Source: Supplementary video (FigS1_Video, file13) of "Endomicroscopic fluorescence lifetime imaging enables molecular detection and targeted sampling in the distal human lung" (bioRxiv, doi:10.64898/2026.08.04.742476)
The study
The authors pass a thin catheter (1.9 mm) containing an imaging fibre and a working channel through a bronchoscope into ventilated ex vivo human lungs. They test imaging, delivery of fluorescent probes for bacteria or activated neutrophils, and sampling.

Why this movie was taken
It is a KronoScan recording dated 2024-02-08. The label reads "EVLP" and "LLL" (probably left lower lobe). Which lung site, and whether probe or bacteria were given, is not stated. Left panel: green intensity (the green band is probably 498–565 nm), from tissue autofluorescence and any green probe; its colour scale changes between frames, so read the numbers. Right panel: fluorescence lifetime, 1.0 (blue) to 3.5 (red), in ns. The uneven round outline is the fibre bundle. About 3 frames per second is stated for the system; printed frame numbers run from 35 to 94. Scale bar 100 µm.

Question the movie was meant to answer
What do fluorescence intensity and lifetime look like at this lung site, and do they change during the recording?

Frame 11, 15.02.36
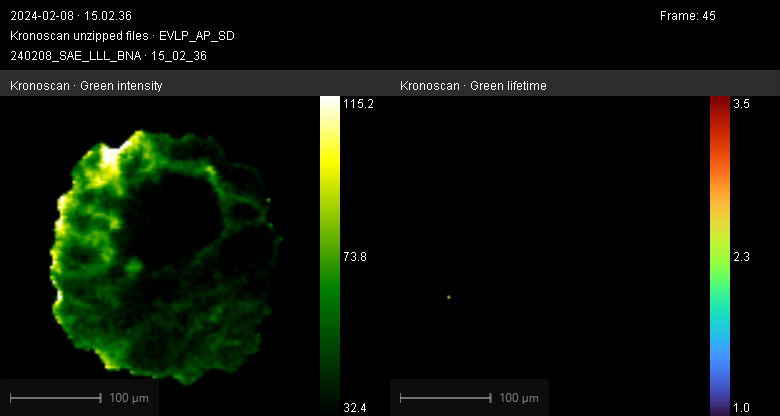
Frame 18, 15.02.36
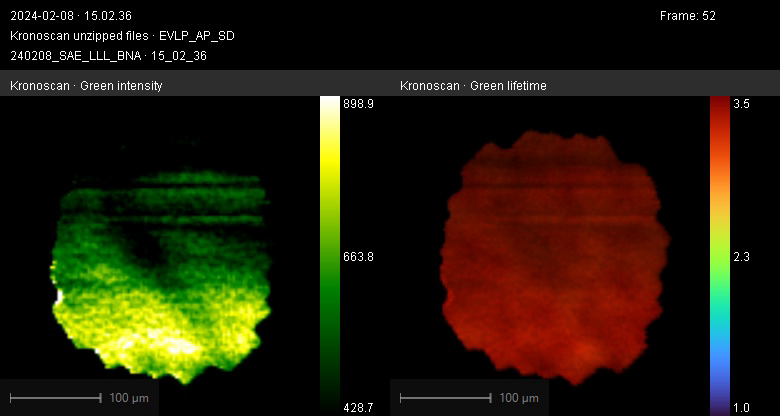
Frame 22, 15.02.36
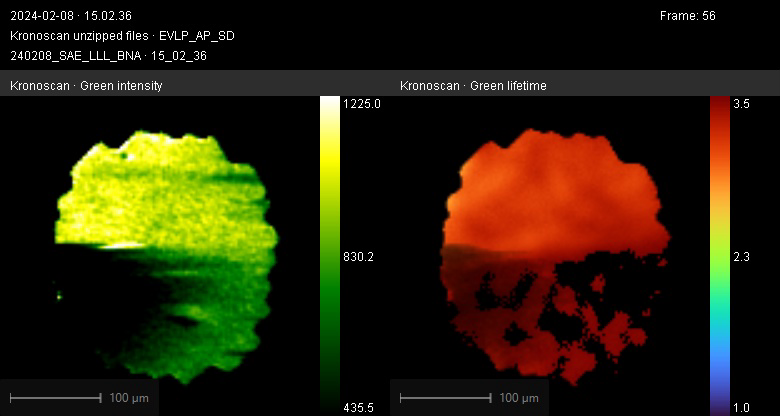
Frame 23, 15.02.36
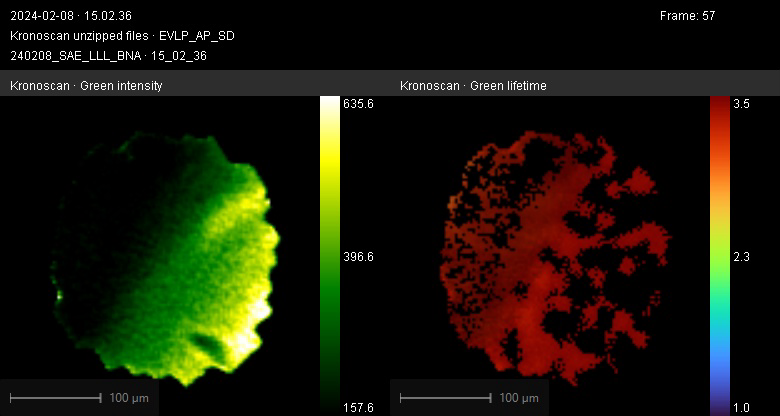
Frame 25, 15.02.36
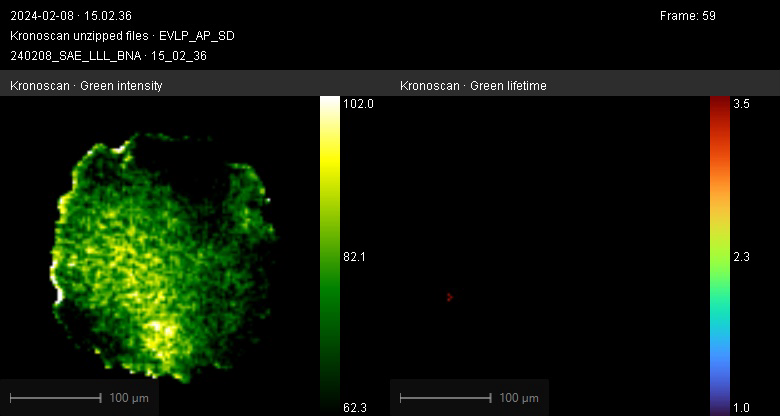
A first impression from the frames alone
One cycle of about 14 frames links the pre-flood tissue jump and all later surges, as a ventilator breath would. Frame numbers in all text fields are printed numbers; the frame fields use file numbers (printed minus 34). Seen: abrupt disturbances start at about 40-41 (strands smear, then a round airspace replaces them), 54-55, 69 and 83, each 14-14.5 frames apart. A second family, a flat or curved bright front followed by patchy tissue, arrives at 61, 75 and 89, again 14 apart. Each later cycle runs in the same order: banded liquid and air, smooth glow retreating to the same margin, dim dome, returning front, slow thinning over patchy tissue. At the stated 3 frames per second, 14 frames is about 4.7 s, near the 12 breaths per minute cited in the summary for an earlier study. Inference: each breath gives two bright events, one at each change of phase. This replaces the summary's irregular 'every 2-3 s' surges and makes a separate hand injection per surge less likely. The jump at 40-41 fits the rhythm before any liquid is seen, so lung motion rather than injection probably sets it. The first flood at 51-52 falls off the rhythm, as expected if it came from the catheter.

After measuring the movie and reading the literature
Probe liquid returns about every 14 frames
In one recording of a ventilated human lung, injected fluorescent liquid left the view and flooded back three times, about 14 frames (roughly 5 s) apart, which is close to the stated breathing rate although no breathing trace was available to test that link.

No ventilator trace, breath hold or syringe log is available, so the proposed cause, breathing, is untested. The one unbiased test available in this movie, autocorrelation, gave almost nothing at 14 frames (r = 0.17 for intensity, -0.23 for motion). What follows is a timing pattern with a likely explanation.

The recording is the source paper's Fig. S2 video, showing about 100 uL of fluorescent probe entering the alveolar space of a ventilated human lung. I rebuilt true intensities from the changing colour scales; frames are consecutive and the surges are real changes in counts. The image is read row by row, so events can be timed within a frame.

Tissue smears at 40.45, before any liquid; bands of liquid and air begin at 69.0 and 83.4. After a dim phase the field refloods at 61.4, 75.0 and 89.2, in 3 of 3 cycles. A period of 14.2 frames fits these six onsets to a fifth of a frame, although the onsets were chosen by eye.

Several findings go the other way. The event at 54-55 is buried in the first flood. The second family's predicted pre-flood event at 47.2 is absent (0 of 1); tissue moves at about 46, and again at 50. The dim phases last 3, 1 and 4 frames, and the bright fillings differ too.

Neither other movie has a 14-frame period. Both, from one session, have a motion cycle of about 17 frames, clear in 4 of 6 segments but not in the first part of S1 or the last of S5. In S5 missing runs of frames also start every 16-18 frames, and the right side brightens before three of them. Rhythmic lung motion is therefore seen with this kind of catheter. At the stated dwell, 14.2 frames last at least 4.65 s and 17 frames at least 5.57 s. The stated breath of 5 s lies between, so frame timing or breathing rate must have differed between sessions.

My reading: the injection made the first flood, and breathing then moved liquid and tissue past the tip (about 70%). Two events per breath is less sure (about 45%). Repeated pushes remain possible, as the nearest paper I opened used several instalments.

The source reports distortion and microbubbles and mentions motion artefact, but I found no periodic reflooding in what I read. Motion in breathing lungs is a known problem. What is left as new is the timing of reflooding in a single recording.

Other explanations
Repeated hand pushes or air flush, one per surge (about 12%): Methods give one 100-200 uL probe dose and a 2 mL air flush for lavage, but related work used 5 x 100 uL instalments. Against: even spacing and the pre-flood match. Untested without a syringe log. The first flood at 51-56 fits a push.
Operator pushes timed to breathing, or one long injection cut up by breathing: not excluded; inside the 70%, since breathing would still be the clock.
Catheter or hand movement (about 8%): could explain the off-beat movements at 46 and 50; explains even spacing poorly.
Chance selection among many events (about 10%): supported by the weak lag-14 autocorrelation.
Bubbles or plugs breaking up by themselves: explains bands within frames, not the returns (small).
Display scaling or spliced frames: rejected here; numbers are consecutive and surges are in counts.

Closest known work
Nearest opened: PMC7485201 (passages): same lung model, 12 breaths/min, Merocy-Van given in 5 x 100 uL instalments under live fibre imaging. Same: intra-alveolar probe delivery filmed in a ventilated human lung. Differs: reports signal rise; no breath-phase surging in passages read. Left as new: only the timing of leaving and reflooding in one recording.
PMC9951616 (passages): KronoScan in Savina-ventilated human lungs at 12 breaths/min; no breath-timed liquid motion in passages read.
PMC6723156 (passages): review; constant movement of breathing lungs makes probe stability hard.
PMC13294411 (passages): alveoli imaged in ventilated patients under dynamic breathing; no liquid surging in passages read.
PMC6363193 (opened): no hit for ventilation, breath or motion.
PMC9759058 (abstract only): respiratory motion complicates lung intravital series.
Perperidis 2017 and Haloubi 2025, cited by the source on motion: not opened.

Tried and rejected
Autocorrelation of mean intensity and motion index here: no convincing lag-14 peak. Same 14-frame period in other movies: 0 of 2; they give 17. Row-wise onset detection fires on most frames around the flood, so cannot choose events by itself. Second family before flooding at 47.2: 0 of 1. Steadily falling surge peaks, which my first version claimed: dropped, since frames 70-72 reach 765-808 counts, above the 714 and 635 peaks. Inspiration against expiration: no marker.

